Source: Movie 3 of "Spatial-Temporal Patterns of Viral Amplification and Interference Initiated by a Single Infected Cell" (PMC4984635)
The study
The authors film how vesicular stomatitis virus (VSV) infection spreads from one infected cell across a monolayer of BHK-21 (baby hamster kidney) cells, and test how defective interfering particles (DIPs, virus-like particles with incomplete genomes) given to that first cell affect the spread.

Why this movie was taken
It is one of three example movies of single plaques. The starting cell was infected in suspension with VSV carrying a DsRed-Express reporter (30 per cell) together with DIPs (dose for this movie not stated; probably 10 per cell, judging from the long filming), then plated among uninfected cells under an agar overlay. Signal, shown in grey, is red fluorescent protein made when viral genes are expressed; DIPs and cells without detectable reporter are not visible. Widefield fluorescence, 4x objective, one image every 2 h; printed clock 3 h to 35 h after infection. Scale bar 200 µm.

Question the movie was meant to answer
When, where and in what spatial pattern does viral reporter expression appear around a cell that started with both virus and DIPs?

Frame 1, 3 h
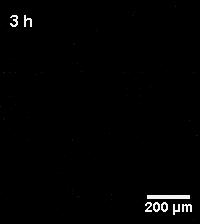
A monolayer of BHK-21 cells lies under agar, seeded with one cell that took up both complete VSV and DIPs. VSV is a negative-strand RNA virus: its incoming polymerase (L with P) copies the N-coated genome into mRNAs in the cytoplasm, and as N protein accumulates the same enzyme also replicates genomes, which bud from the cell surface as new virions. DIP genomes are truncated and typically encode no working polymerase, so they replicate only by borrowing these proteins; being short and strongly replicated, they divert polymerase and N from full-length genomes. BHK-21 cells are known to mount little interferon defence, so any restraint on spread should come mainly from this competition. The agar limits bulk flow, so progeny should mostly reach nearby cells. The experiment asks whether DIPs in the founder delay, weaken or distort the spread, including through DIPs passed on to its neighbours.

At 3 h no cell shows reporter above background; the scattered faint specks have no convincing cell shape. The founder is therefore dark and cannot be located. It is probably in early transcription, with DsRed-Express still too scarce or immature to detect, perhaps held down further by DIPs. Darkness here does not mean absence of infection.

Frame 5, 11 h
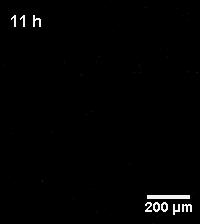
No cell has accumulated detectable DsRed-Express by 11 h, so the founder's viral gene expression is still below the visible threshold. The faint specks do not persist in the same places since 3 h, which argues against a slowly brightening cell.

The silence now says more than it did at 3 h. In the same kind of experiment without DIPs, viral reporter became detectable about 7 h after infection of the founder, and DIPs in the founder lengthened that delay (PMC5600374). DsRed-Express matures in roughly an hour, so slow maturation does not explain the darkness either. DIP genomes have probably taken much of the founder's polymerase and N protein, leaving few full-length genomes to transcribe the reporter. The founder could still be releasing DIPs and a few complete virions, with neighbours already infected but dark. Weak expression could also be hidden if the display is scaled for brighter cells later, and with no DIP-free plaque in this field, interference remains an inference.

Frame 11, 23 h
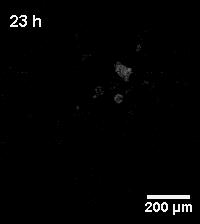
Viral gene expression has now crossed the detection threshold, first in one place: a single source about 40 µm across, roughly one cell, appears at 19 h. Infectious, reporter-carrying genomes therefore survived a silence of about 16 h from the first image. This source brightens and fills out by 23 h to a patch about 80 µm long, either because dim parts of a large cell become visible or because adjoining BHK-21 cells switch on. As the earliest expression it is the best candidate for the founder, though an early-infected neighbour of a still dark founder is possible.

By 23 h a second, roughly cell-sized source lies about 130 µm from the patch, and a fainter one about 100 µm from the second. Neither stood out from background at 21 h. They trail the first source by only about 4 h, less than the 7 h or so that VSV alone needs to become detectable in this system (PMC5600374), so they were probably infected before the first source became visible.

The dark cells between them may be uninfected, or may hold DIPs with too few complete genomes to express the reporter. Cells that happened to receive virus with few or no DIPs would light up first, giving a patchy pattern. That is my inference, since DIPs are unseen; sparse virion delivery could look similar.

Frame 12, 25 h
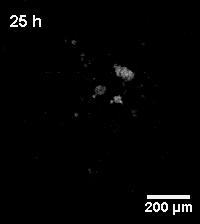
The infected cells already visible are now making more viral protein: all three main sources brighten within 2 h, and the faintest at 23 h fills in to a rounded patch about 50 µm across. Viral polymerase is probably transcribing a growing pool of full-length genomes there, with DsRed-Express maturing behind it. If DIPs are present in these cells, they have not stopped expression.

The largest patch brightens with little change in extent, so most of the gain comes from cells already infected. The source below it becomes more compact, with small bright knobs at its edge. The cell may be rounding and blebbing, since VSV M protein shuts down host gene expression and disrupts the cytoskeleton, but newly expressing neighbours could look the same.

A few small weak spots lie farther out, one roughly 270 µm from the largest patch. They may be new infections or debris; whether they persist and brighten will tell. The cells between the sources remain dark, so the pattern is still patchy.

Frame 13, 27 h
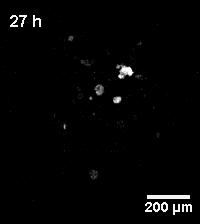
The infected cells already visible are still accumulating viral protein while their shape breaks down. The largest patch brightens sharply while its area shrinks by about a fifth; it draws into separate lobes with gaps between them, as expected if several adjoining cells are rounding and pulling apart. Rounding also thickens a cell, so some of the gain in brightness is DsRed-Express concentrated into less area. Its total signal also rises by about half, however, so synthesis or reporter maturation continues. The second source has lost its edge knobs and become a smooth, brighter body about 40 µm across, which favours retraction or blebbing over newly expressing neighbours. It gains proportionally least. The third source is still dimmer than the other two but gains in about the same proportion as the largest patch, so it is running later, not weaker.

Expression may also be starting farther away: a dim, cell-sized patch appears about 360 µm from the nearest bright source, close to a faint speck seen at 25 h. It could come from a virion carried in fluid under the agar. The spot 270 µm out persists, slightly displaced and brighter, and several other weak spots nearer the patch persist or strengthen, so these are probably infected cells; a few others fade. Most intervening cells remain dark, so spread is still discontinuous.

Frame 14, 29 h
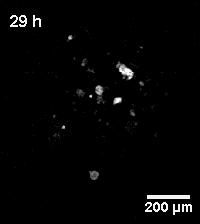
More BHK-21 cells are switching on viral genes, mostly near the earlier infections. A patch about 90 µm from the third source, barely visible at 27 h, fills in; weak expression also appears right beside that source, and another cell-sized spot lights up about 90 µm from the second. Virions released by the earlier cells could explain this, as 10 h have passed since the first expression at 19 h, longer than the 7 h or so that VSV without DIPs takes to become detectable in this system (PMC5600374). These cells could equally have been infected earlier and slowed by DIPs.

The patch about 360 µm away persists, brightens and rounds up, supporting real infection rather than debris, so virus has probably crossed a wide dark gap. The third source is also catching up, and its total signal now matches the second's.

The largest patch gains no more total signal and is now one elongated mass with small knobs, so its lobes have not kept separating as I suggested. The second source has changed from rounded to angular, so its rounding was not a steady one-way process either. Dark gaps remain, keeping the spread patchy.

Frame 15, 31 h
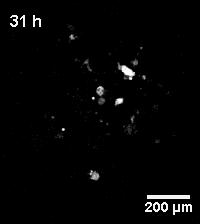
Viral expression and cell damage are now advancing together, at different stages in neighbouring cells. The largest patch has probably stopped accumulating viral protein: it condenses by about a tenth in area and looks brighter, but its total signal is almost unchanged since 27 h. Part of it saturates the display, so a modest rise could be hidden and its even look is not evidence of merged cells. It keeps a thin process at one end and small bodies along its edge, perhaps blebs, fragments or adjoining cells. A new cell-sized source appears about 55 to 60 µm from its centre, consistent with short-range delivery of virions or with a DIP-slowed cell finally expressing. The weak signal beside the third source gathers into a smooth disc, so that infected cell is probably rounding. The remote cell brightens and grows knobs on one side, suggesting blebbing.

The patch about 90 µm from the third source has vanished, so its expression was not sustained as a visible signal. Its cell probably lost membrane integrity and leaked soluble DsRed-Express, or detached; stopping synthesis alone should not erase such a stable protein in 2 h. Losses like this mean the bright cells undercount those infected. The spread stays patchy, with no continuous front.

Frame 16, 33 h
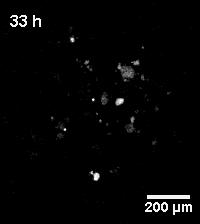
The earliest infected cells are now reaching the end of infection: they lose their contents faster than they make viral protein. The largest patch collapses within 2 h to a dim, grainy remnant, shorter and broader at about 70 µm, with less than half its previous mean brightness and no shrinkage to explain the loss. DsRed-Express is stable and the second source stays bright, so the likeliest cause is membrane failure that lets soluble reporter leak out. The bulk of the patch dims together, as one large cell or cells failing in step would. The former process at its end does not: it stays bright as a small separate-looking body, so the patch probably included at least one other cell.

The third source disappears almost completely in the same 2 h, from near its brightest, so its cell has probably ruptured or detached. Its disc-shaped neighbour, about 50 µm away, remains as the single faint, grainy body, lengthened toward the empty site but about as bright as before. Adjacent infected cells are thus at different stages.

Elsewhere infection is still advancing. The remote cell becomes brighter and more compact, and weak signal about 135 µm from the second source gathers into a rounded, cell-sized patch. VSV buds before lysis, so the dying cells have probably already released progeny, yet much of the surroundings stays dark.

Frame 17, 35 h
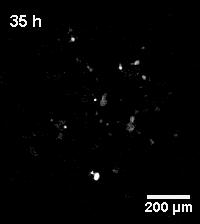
The second source now follows the largest patch and the third source into death: its cell goes from bright at 33 h to almost no signal, and the patch's grainy remnant is gone too. Loss this fast of a stable protein again points to membrane rupture or detachment. The summed reporter in the field falls by about a third although the number of small sources does not, so the drop comes from losing the few bright early cells.

Around the vanished patch, three small bodies remain, one of them the former process at its edge. Each is brighter at its peak, but two have no more total signal than before, so they are mainly condensing, while the third gains. They are probably neighbours infected by the patch's progeny and now rounding, though fragments of the dead cell could look similar. The third source's former neighbour persists as a faint, tapered body and brightens slightly; it is not yet leaking and probably still expresses weakly. The remote cell stays bright with its side knob, and weak expression strengthens slightly farther out.

By 35 h expression is therefore scattered over several hundred micrometres with no continuous front. That fits a delayed, patchy spread shaped by DIPs, but cell loss also empties the centre, and dark cells cannot be assigned to interference, lysis or no infection.

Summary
VSV polymerase transcribes and copies full-length genomes, and progeny bud to infect neighbouring BHK-21 cells. DIP genomes compete for the same polymerase and N protein. No cell shows reporter through 17 h. At 19 h one source about 40 µm across appears; by 23 h it is a patch about 80 µm long and two cell-sized sources have joined it. These brighten through 27 h, when a separate cell appears about 360 µm from the nearest bright source. From 29 to 31 h more cells switch on, mostly weakly, while the largest patch stops gaining total signal and condenses. Early cells then disappear: most of the patch and the third source at 33 h, the second source and the patch's remnant by 35 h. Such fast loss of a stable protein suggests membrane rupture or detachment. Meanwhile outlying cells brighten, leaving scattered expression over roughly 650 µm with no continuous front; total signal peaks at 31 h. Viral amplification therefore moves outward as early infected cells die. DIP competition probably contributes to the delay and gaps, but is never seen directly.

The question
Reporter expression becomes visible at 19 h in a single place, then by 23 h in two nearby cells, then around these and at distant sites. The pattern is patchy and irregular, neither a filled disc nor a ring. The 3 and 11 h frames show the silence, 23 h the separate sources, 27 h the distant cell, and 31 and 35 h the scattered expansion and loss at the centre. Two companion plaques give context. The paper's normal plaque lights up at 7 to 9 h and grows as a filled disc about 2 mm across by 27 h. Its slow plaque starts at 19 h, as this one does, yet forms a filled patch about 0.7 mm across by 27 h. A late start alone therefore does not make a plaque patchy. The movie answers when, where and in what pattern clearly for detectable expression, but only partly for infection: the first source may be the founder but cannot be proved to be, and dark cells have no known state. It does not show that DIPs caused the pattern. In related work with labelled DIPs, more DIPs in the founder lengthened the delay and gave patchy spread, with separate zones of virus and DIP expression (PMC5600374).

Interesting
First, infection may jump dark gaps: the cell about 360 µm away appears at 27 h, before many nearer cells, and persists to 35 h. Fluid under the agar may have carried virions, or intervening cells may be infected but dark. I am fairly sure it is infected, unsure of the route. Staining for viral N protein and varying overlay stiffness would test this.

Second, reporter disappears abruptly: the largest patch and the third source both go from at or near their brightest at 31 h to a remnant or nothing at 33 h. Membrane rupture is likely, though detachment is possible. Minute-scale imaging with a membrane-impermeant DNA dye and phase contrast would separate them.

Third, most of the 80 µm patch dims as one unit, so it might be one large cell or adjoining cells dying in synchrony; a small body at its edge survives, so at least two cells are likely. Cell fusion is a weaker option, because rhabdovirus G needs a pH below about 6.5 to fuse membranes (PMC3280520). Confidence is low, because its outline changed repeatedly and 4x cannot resolve boundaries. Membrane and nuclear labels, with overlay pH measured, would test this.

